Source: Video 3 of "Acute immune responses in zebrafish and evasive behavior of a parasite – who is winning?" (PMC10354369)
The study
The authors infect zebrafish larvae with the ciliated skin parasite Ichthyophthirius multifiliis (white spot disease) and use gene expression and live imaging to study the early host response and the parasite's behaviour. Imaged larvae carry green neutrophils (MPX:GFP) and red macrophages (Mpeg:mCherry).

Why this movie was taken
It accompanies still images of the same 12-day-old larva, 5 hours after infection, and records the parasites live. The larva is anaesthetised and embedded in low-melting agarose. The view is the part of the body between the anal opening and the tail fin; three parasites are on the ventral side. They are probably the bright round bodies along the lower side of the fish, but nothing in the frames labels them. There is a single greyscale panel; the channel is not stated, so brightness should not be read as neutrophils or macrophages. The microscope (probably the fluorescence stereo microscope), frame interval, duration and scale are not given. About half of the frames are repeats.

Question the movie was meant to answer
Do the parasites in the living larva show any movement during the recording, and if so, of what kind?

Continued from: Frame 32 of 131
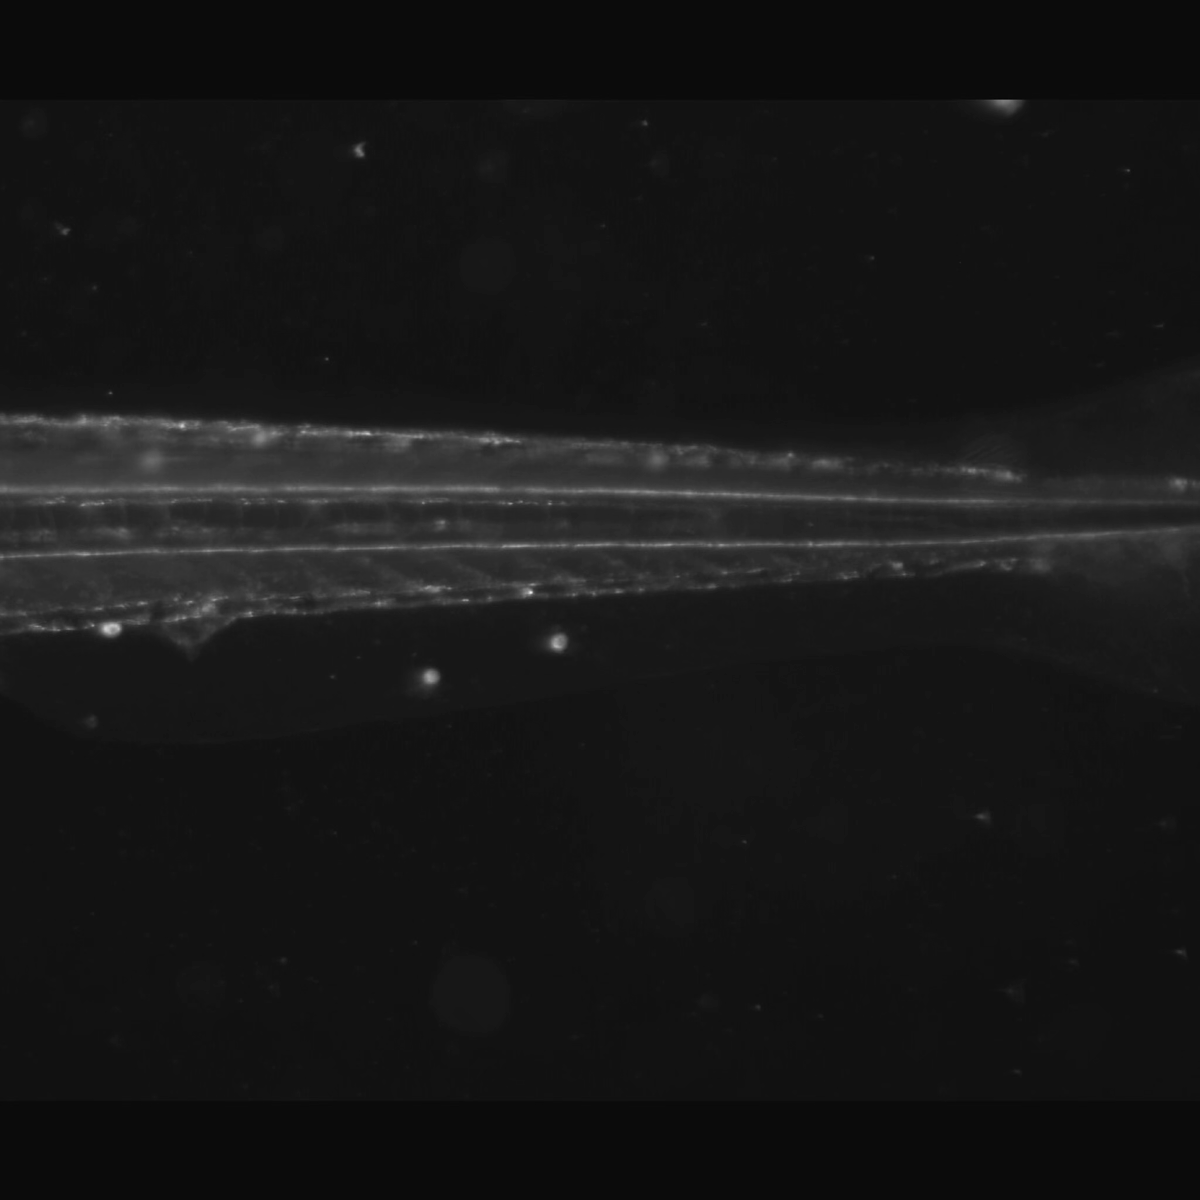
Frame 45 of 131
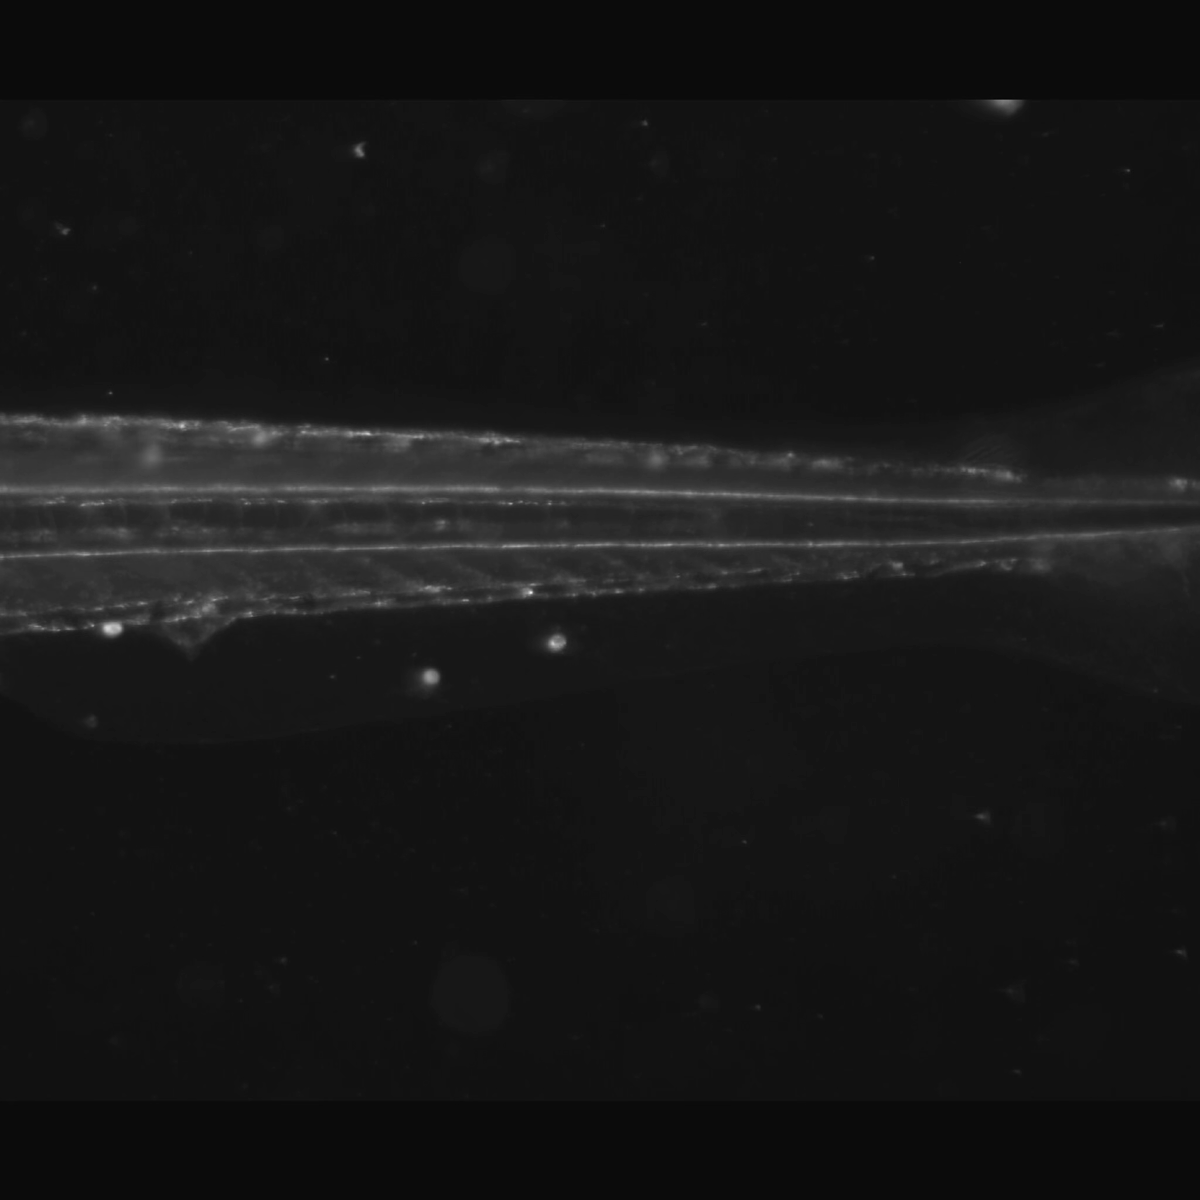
The body in the dorsal flank has begun to move back dorsally, by about a quarter of its blurred width, and has become slightly taller, while its tailward edge barely moves. The nearby patch and muscle edges are still, so the host has not shifted. A leukocyte extending protrusions would do this, as would a flexible ciliate lengthening or turning side-on. I leaned towards a ciliate partly because the body stayed round, and that argument is now weaker.

The parasite against the ventral margin showed a bright dorsal band partway through this interval and is now more evenly bright. It has also edged tailward by a small fraction of its length. The repeated exchange of bright and dim sides fits rolling better than a vacuole cycle.

The posterior fin-fold parasite has stopped turning. Its bright arc came round to the headward edge soon after the last note, then slipped back slightly, and it now shows one bright point on the ventral-headward side. It stays where its earlier ventral step left it. The anterior parasite keeps its place but still changes its interior pattern from image to image.

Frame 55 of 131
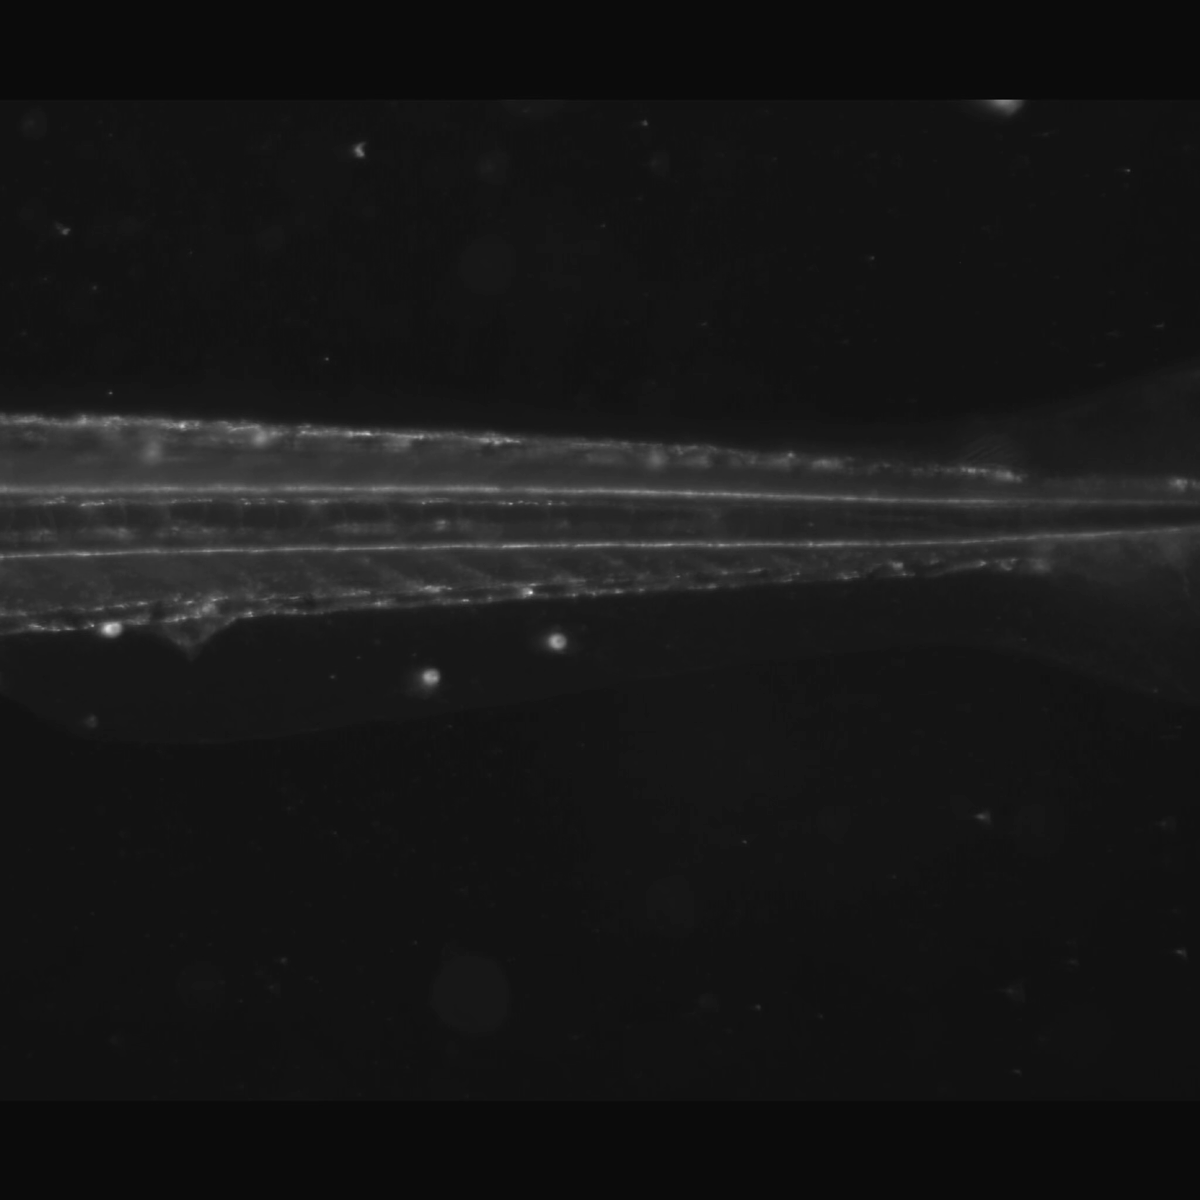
The parasite against the ventral margin keeps rearranging in its pocket. It became distinctly rounder for a few images and now shows a brighter headward core with a dimmer zone toward the tail side, while the adjoining margin and outgrowth stay fixed. This is not simply the earlier dark-centre appearance coming back. A new arrangement fits a cell presenting another face as it rolls better than one vacuole refilling in place. Its small tailward shift has largely reversed.

The posterior fin-fold parasite has lost its bright arc, passed through an evenly bright phase, and now shows a headward crescent around a dim tail side. A turn that brings a plainer face toward the viewer would do this, though no feature can be followed through the even phase. The anterior one keeps its site, with a faint dark mark among its changing patches.

The body in the dorsal flank has moved a little nearer the dorsal margin, by about a fifth of its width, and is narrower and taller. The movement is slow beside its earlier run, and its identity is no clearer.

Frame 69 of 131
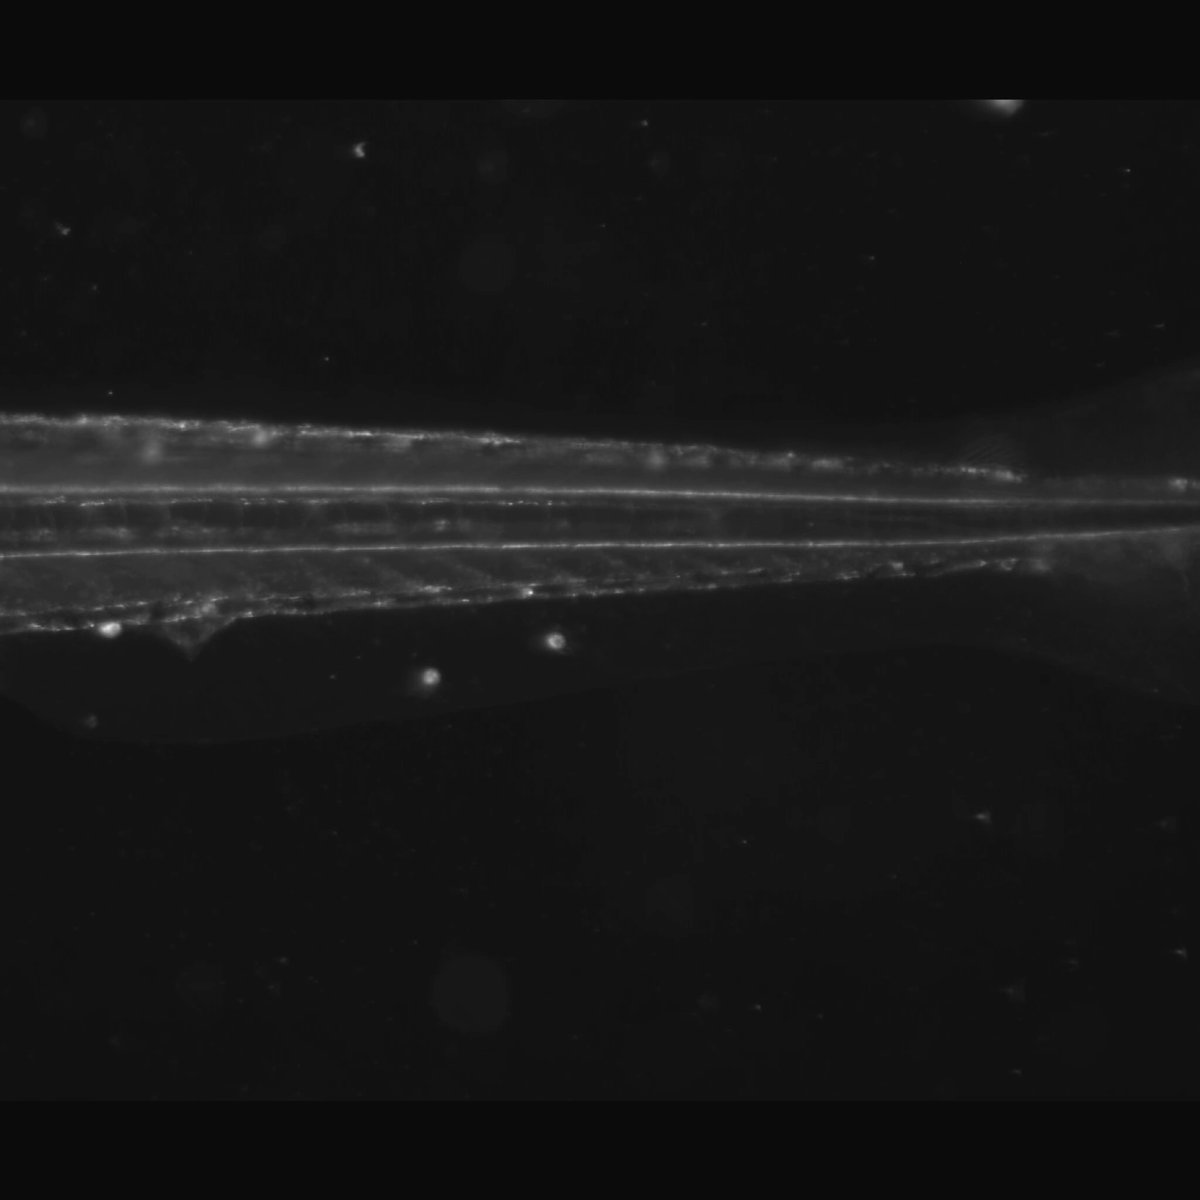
The posterior fin-fold parasite makes about one full turn. Its bright crescent passes from the headward edge over the dorsal side to the tailward edge, then ventrally and back to the headward edge, where it stops with a dim region facing the tail. The crescent can be followed through successive images, so this is rotation seen directly, in the same sense as its earlier slower turn. The cell's centre also swings by about a fifth of its width and ends slightly farther headward, as if it wobbles in a pocket looser than itself. Beating cilia are the likely motor, though they are not resolved.

The parasite against the ventral margin is still working in place. A dark centre inside a bright rim comes and goes, and the cell ends flatter along the body axis with a bright dorsal band. This again fits an uneven, slightly elongated cell rolling about its long axis. It has begun to edge headward by a small fraction of its length while the host margin stays fixed.

The anterior fin-fold parasite keeps its centre but changes its interior pattern in almost every image, perhaps turning too fast to follow.

The body in the dorsal flank stays parked over the muscle, its taller outline little changed.

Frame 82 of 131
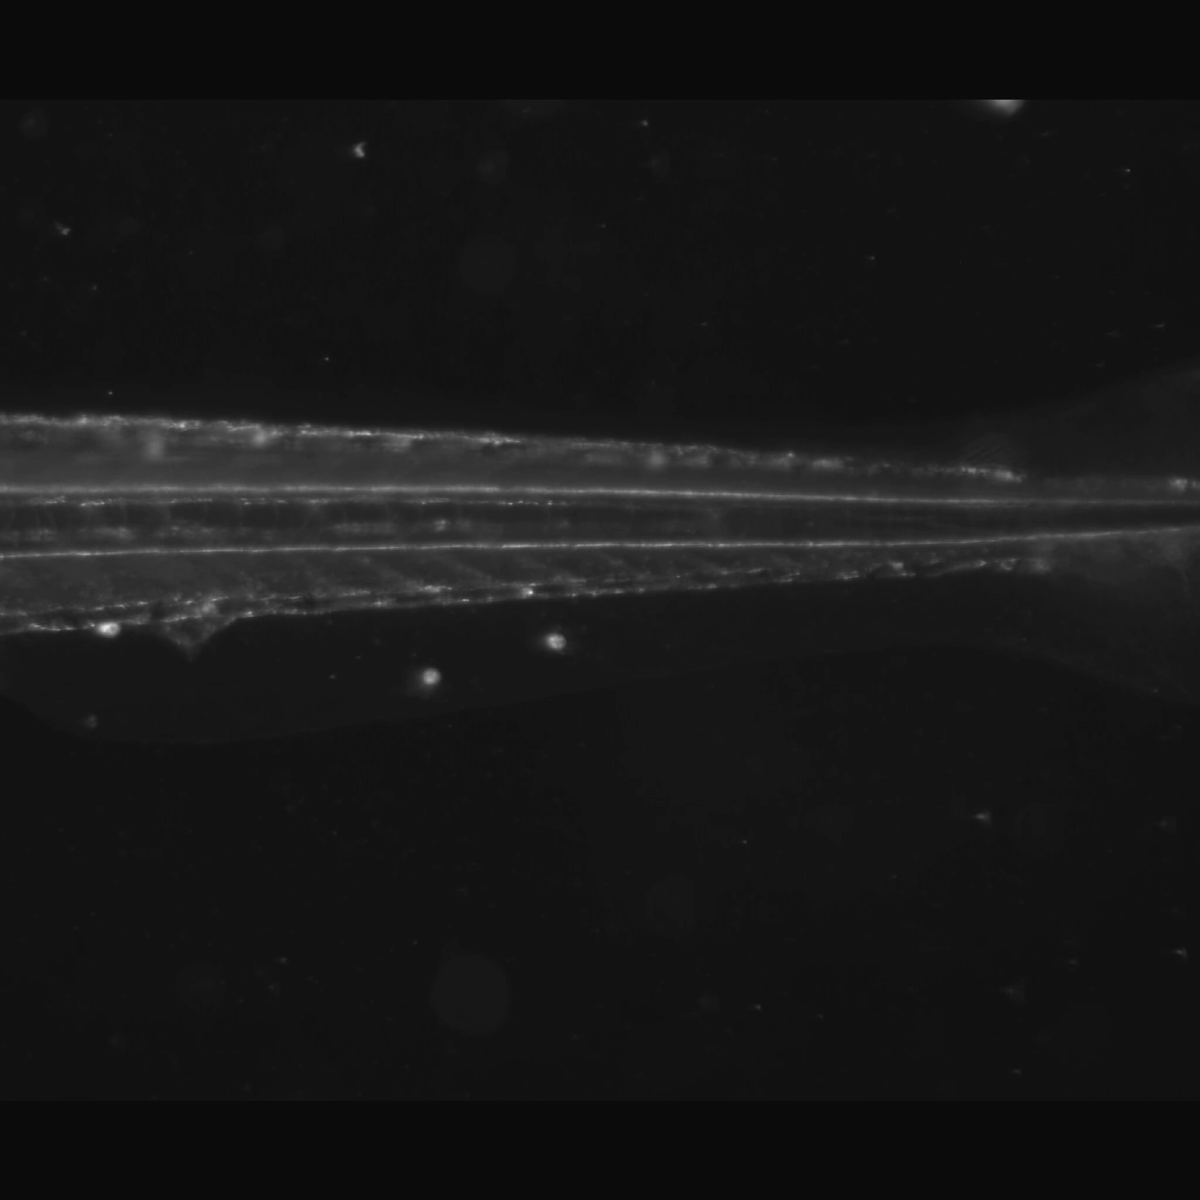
The parasite against the ventral margin is still rearranging. Its brightness has swung from the dorsal side to the ventral side and back to the dorsal side, and it ends with a small dark region set toward the tail side inside a bright rim, its profile as flat as before. A return to the dorsal-bright face after passing through the ventral-bright one is what a cell rolling about its long axis should show, and a vacuole near one end would not swap the two flanks. The cell has also moved on headward, so that it now lies about a tenth of its length from where it started, while the adjoining margin and outgrowth stay fixed.

The posterior fin-fold parasite has paused after its full turn. Its crescent stays on the headward side around a dim tail-side region, shifting by only a small angle. The anterior one holds its site and keeps changing its interior pattern.

The body in the dorsal flank has stretched dorsally into a slightly taller, blurred shape, its centre slightly nearer the dorsal margin, with little travel along the trunk. A probing leukocyte or a ciliate turning in place would both do this, so its identity remains open.

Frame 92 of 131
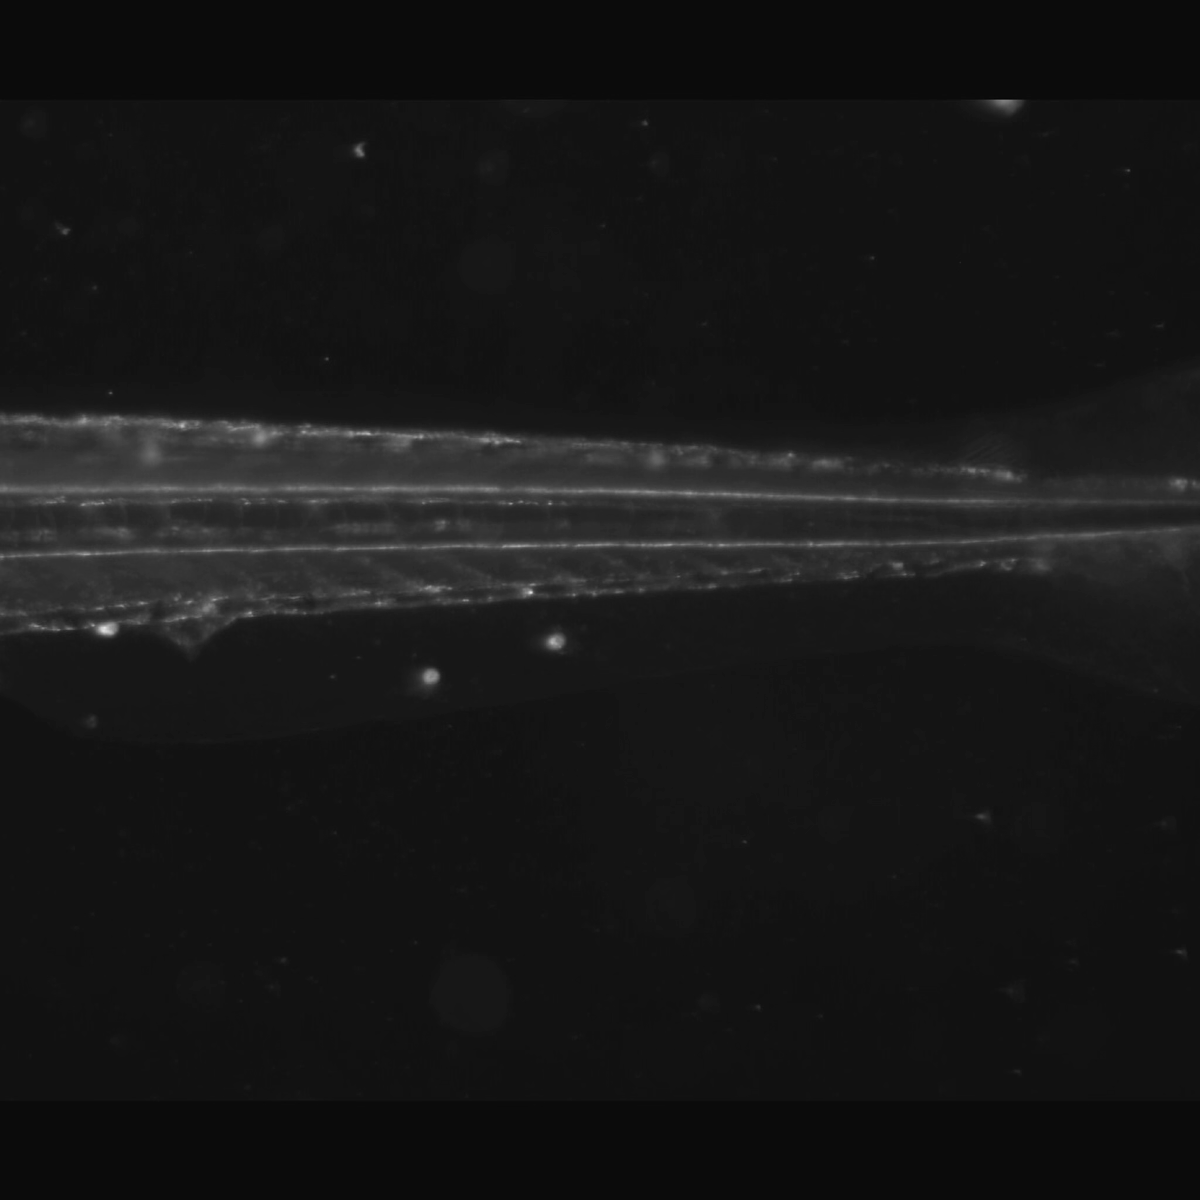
The parasite against the ventral margin has changed its face again and is still edging headward. The small dark region near its tail-side end is gone and the brightness has swung from the dorsal to the ventral side, continuing the alternation already seen and so again fitting a cell rolling about its long axis. Both its headward and tailward borders have moved, so this is a real shift, by now roughly a sixth of the cell's length from its starting place, while the adjoining margin and outgrowth stay fixed. It could be widening its pocket or slowly pushing along the body margin.

The body in the dorsal flank has edged ventrally and headward, away from the dorsal margin, by about a third of its blurred width, and has drawn in to a rounder, equally bright shape. The patch behind it keeps its place and sharpness, so this body has moved by itself. The step reverses its recent dorsal stretching, suggesting local wandering rather than a new run.

The posterior fin-fold parasite's crescent has swung back by a small angle, against the sense of its full turn, and the anterior one's interior keeps changing. Neither leaves its site.

